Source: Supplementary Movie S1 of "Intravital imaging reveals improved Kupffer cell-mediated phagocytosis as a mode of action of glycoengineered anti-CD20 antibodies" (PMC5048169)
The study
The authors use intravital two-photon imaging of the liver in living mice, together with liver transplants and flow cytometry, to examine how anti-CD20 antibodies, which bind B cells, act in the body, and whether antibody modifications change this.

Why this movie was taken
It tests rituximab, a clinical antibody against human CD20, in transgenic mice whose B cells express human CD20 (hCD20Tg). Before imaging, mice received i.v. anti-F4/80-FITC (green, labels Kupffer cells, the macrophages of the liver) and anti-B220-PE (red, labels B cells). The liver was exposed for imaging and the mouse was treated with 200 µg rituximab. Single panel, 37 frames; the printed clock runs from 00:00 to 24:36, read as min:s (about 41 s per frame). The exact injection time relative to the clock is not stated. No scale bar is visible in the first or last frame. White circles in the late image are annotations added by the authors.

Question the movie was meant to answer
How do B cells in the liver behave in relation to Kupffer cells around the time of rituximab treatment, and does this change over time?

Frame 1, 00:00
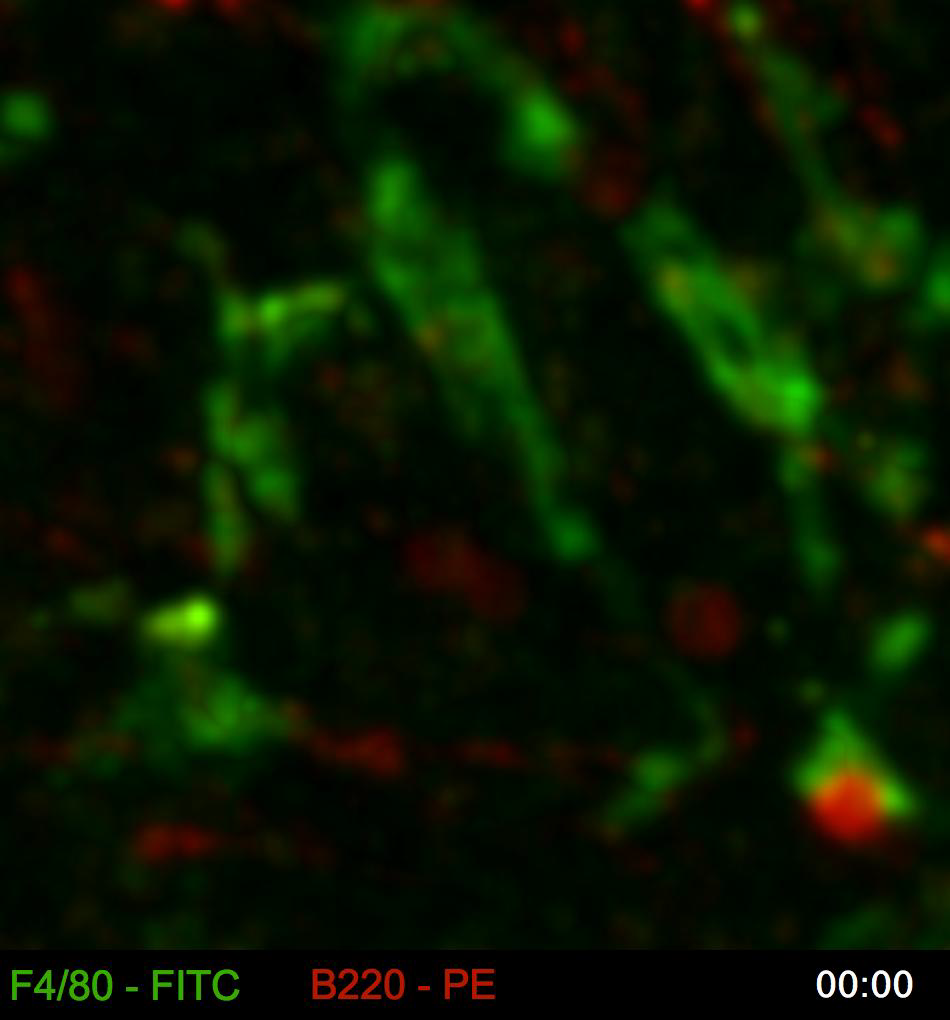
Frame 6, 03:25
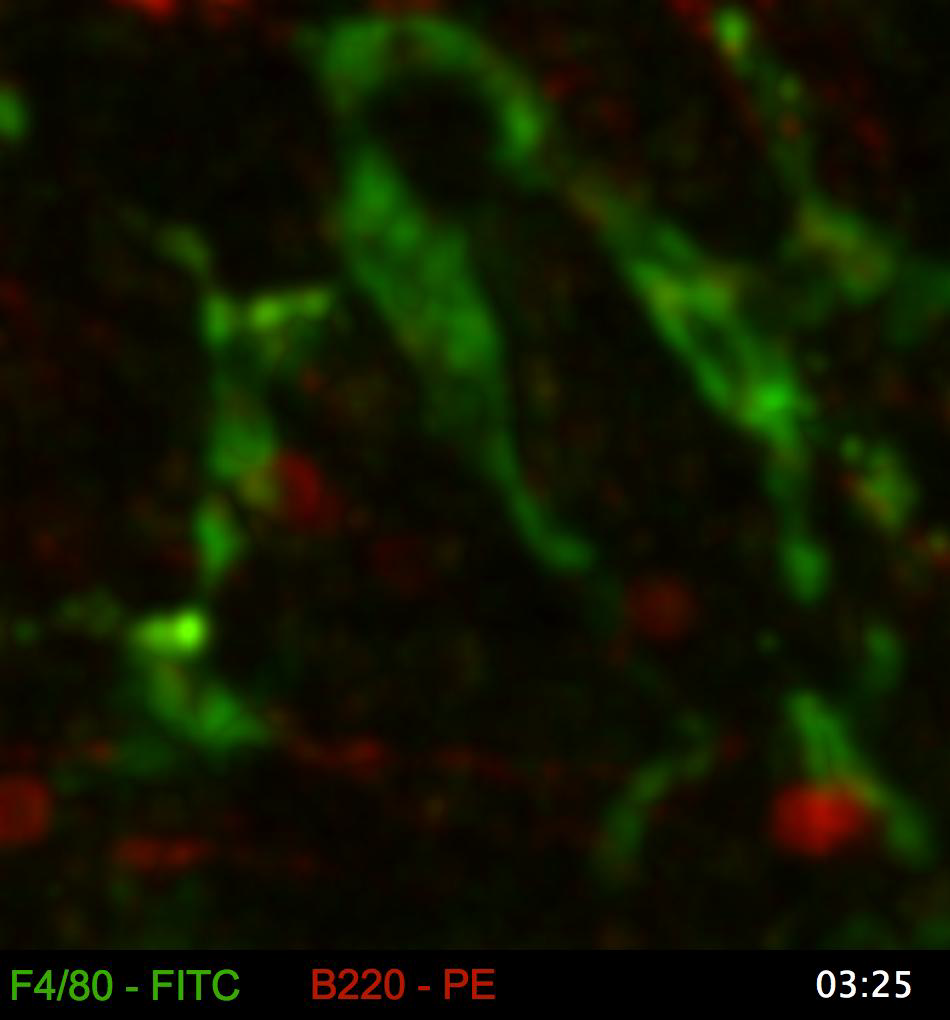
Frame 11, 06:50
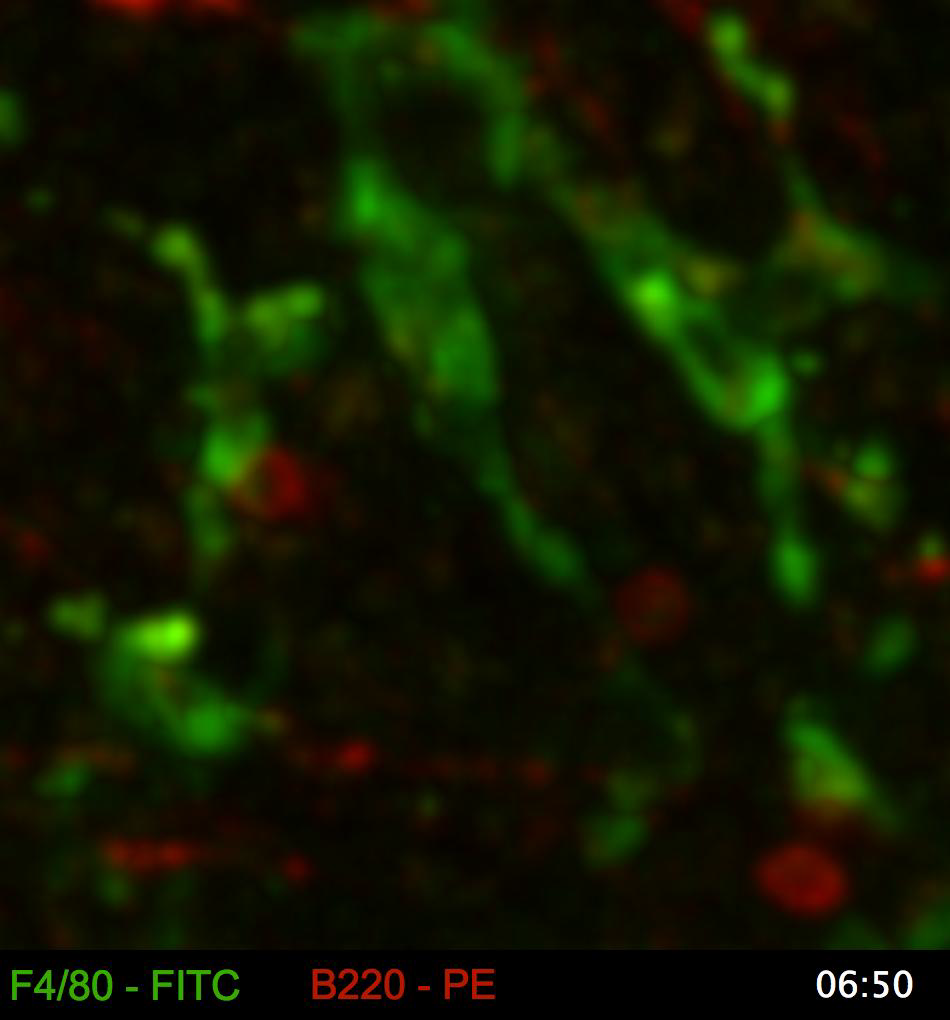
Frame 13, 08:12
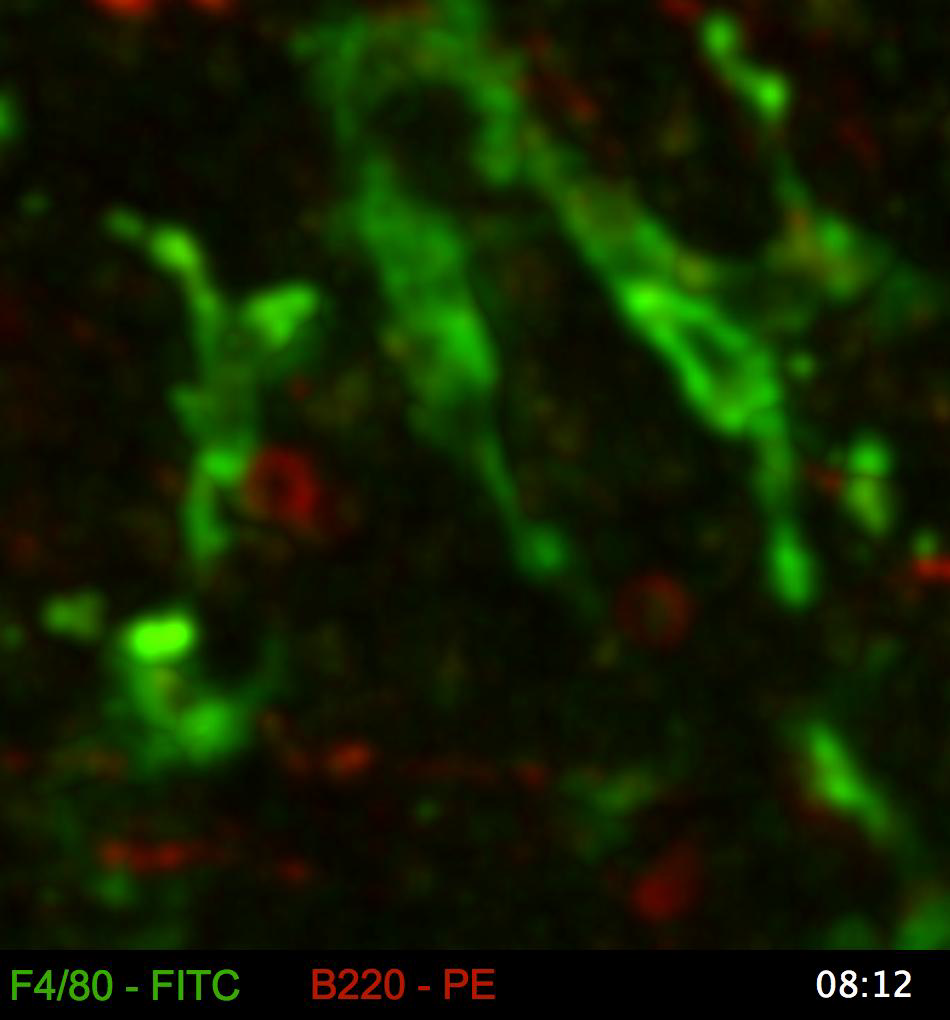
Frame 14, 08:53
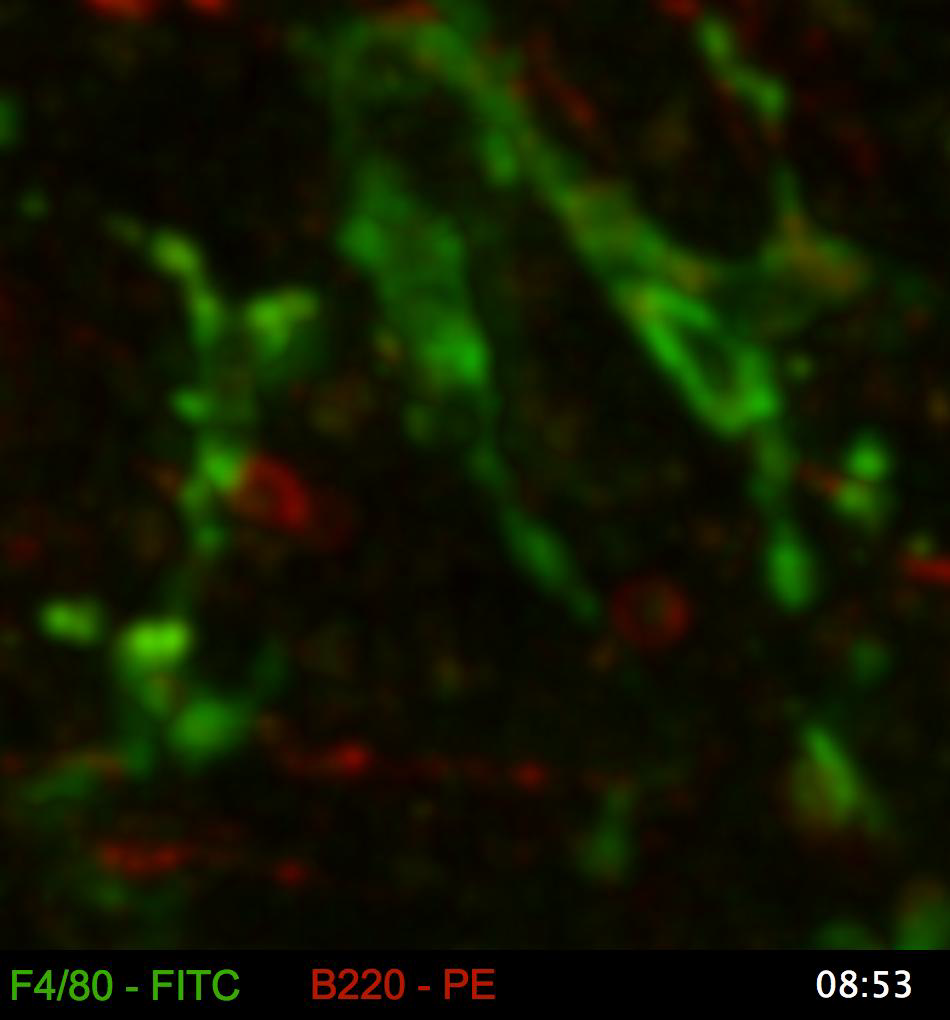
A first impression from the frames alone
Possible slow enclosure of a dim B220-positive body before rituximab. Seen: from 00:00 to 01:22 a dim, roughly cell-sized B220-positive body lies in the gap at the end of this Kupffer cell. From about 02:03 it loses its separate outline while F4/80 extends over the same place. By 07:31-10:15 an F4/80-bordered oval with faint mixed signal sits there. After the card a similar F4/80-bordered oval persists to 24:36, dark to faintly B220-positive, with a compact double-labelled spot at its side. Inference: the Kupffer cell may have taken up or covered a dying, aged or antibody-labelled B cell over several minutes without rituximab. If so, the drug would speed up an existing activity, and the before/after contrast in my notes (open contacts, then wrapping) would be too strict. Alternatives are a B cell leaving as a macrophage process moves in, overlap in depth, or the oval being a nucleus or sinusoid lumen. The body is dim, so this is tentative.

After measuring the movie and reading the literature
Liver macrophage covers dim B220 body before drug
In one case, over about nine minutes before rituximab was given, a liver macrophage's label came to overlap a dim, cell-sized B220-positive body; whether the macrophage swallowed it or merely lay over it cannot be told from a movie without depth.

Whether this macrophage swallowed the body cannot be tested here: there is no depth, B cell reporter or endothelial label, and the one usable surrogate, a cup-shaped F4/80 shell, proved weak.

Kupffer cells sit in liver sinusoids, extend motile processes and wrap antibody-coated B cells within minutes. One B220 body of the 4 followed before rituximab became covered. In frames 1-2 it lies free at the tip of the Kupffer cell; by frames 14-16 F4/80 above 35 is found in 92-100% of directions, though above 50 in only 68-78%. The first reader thought the body lost its outline. It did not: in red alone it remains as a ring, 29-33 after bleed correction. So it did not leave as the macrophage arrived, and green bleed did not create it. The other 3 did not become covered: one stayed free, one touched a Kupffer cell (cover up to 0.38), one began at 0.62 and lost cover.

Cover is not engulfment. The single control, a circled cell after the drug, is covered in about 2 min and later shows F4/80 outside its B220 ring, clearly in 4 of 7 frames. But in its frame 24 it too is centre-high, just like the body. The lack of a shell thus favours overlay without excluding early uptake. The body is dim and adjoins red strands like sinusoid lining, so it may not be a B cell; its size and ring match one. It is roughly stationary, but so is the free B cell. Local focus change is not excluded: tissue correlation falls to 0.71-0.91 by frame 16. After the card an F4/80-bordered oval persists with falling red, which favours enclosure if it is the same object, but that is inferred and by then drug is present.

Elsewhere there is no repeat (0 of 3 movies opened). Before GA101, about 3 encounters give 0 enclosures, and one largely overlapped cell is clear again a frame later. Low-dose rituximab shows one passing contact.

The paper's live counts are zero before treatment (Figs 2D, 4B), yet its fixed sections score about 15% of liver B cells as engulfed in untreated mice (Fig 3C; Fig S3). A non-zero baseline, or a scoring overlap of that size, is already plotted. What remains is one live overlap event, with about a one in five chance of being drug-free uptake of a B cell. PMC3859399 could not be opened.

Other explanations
1. Slow engulfment of a dim B cell before the drug, about 25%. For: B-cell size, ring-like B220, full cover at >35, lasting bordered oval. Against: no shell before the card, only 0.68-0.78 cover at >50, at least four times slower than the one control, no death marker.
2. Body is not a B cell but a sinusoidal-lining soma or another weakly labelled cell, about 40% (overlaps with the overlay reading). For: dim; joins red strands like sinusoid lining, upstream red p95 31-50 against body 29-33. Against: B-cell size and ring. Stationarity does not discriminate, since the free B cell is about as stationary.
3. B cell left as the process arrived: rejected before the card; the red ring stays.
4. Green bleed makes the body: rejected; present when green is ~10, slopes 0.035-0.14 in frames 2-16.
5. Focus or z drift as whole cause: about 15-20%. For: the ring sharpens; window correlations fall to 0.71-0.91 by frame 16, when cover is complete. Against: four of five windows stay at 0.85-0.99 in frames 1-12 and the free B cell shows no matching trend. Local tilt not excluded.
6. Macrophage nucleus or lumen: rejected for the pre-drug body, possible for the post-card oval.
7. Uptake of a B cell caused by labels or surgery, if rival 1 holds: untested. Fig 2 legend says B220 Fab; Movie S1 legend says only B220-PE.

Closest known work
Nearest opened: PMC5048169 (source). Same: a baseline of B cells scored as engulfed without anti-CD20 (Fig 3C, Fig S3). Differs: static, wild-type, no time course; its live plots give zero. What is left as new is only one slow overlap event watched over time.
PMC9525399 (passages opened): motile Kupffer protrusions in healthy mice, particle uptake lasting up to about 10 min; same motility and time scale, but particles, not B cells.
PMC7527534 (review, passages opened): antibody coating potentiates Kupffer uptake of tumour cells; B cells in liver listed as still needing imaging.
PMC3859399 (Montalvao 2013, same laboratory): tried, not in the open collection; its untreated controls are unchecked, the main gap. PMC3904600: cited in the review only, not opened.

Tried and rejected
Body leaving before F4/80 arrives: rejected by red persistence. Bleed-through: rejected. Double-labelled spot as digestion product: rejected, present from frame 1. Cup test as proof of overlay: withdrawn, since the control itself fails it at frame 24. Strict immobility of the body as evidence for an endothelial cell: withdrawn. Phase-correlation drift was contaminated by shape change and replaced by several windows. Post-card ring tracking jumped to the bright spot, not used. Free-cell track lost at frame 16 and lower-right track from frame 10, not used. Repeat in S3 and S4: none found.

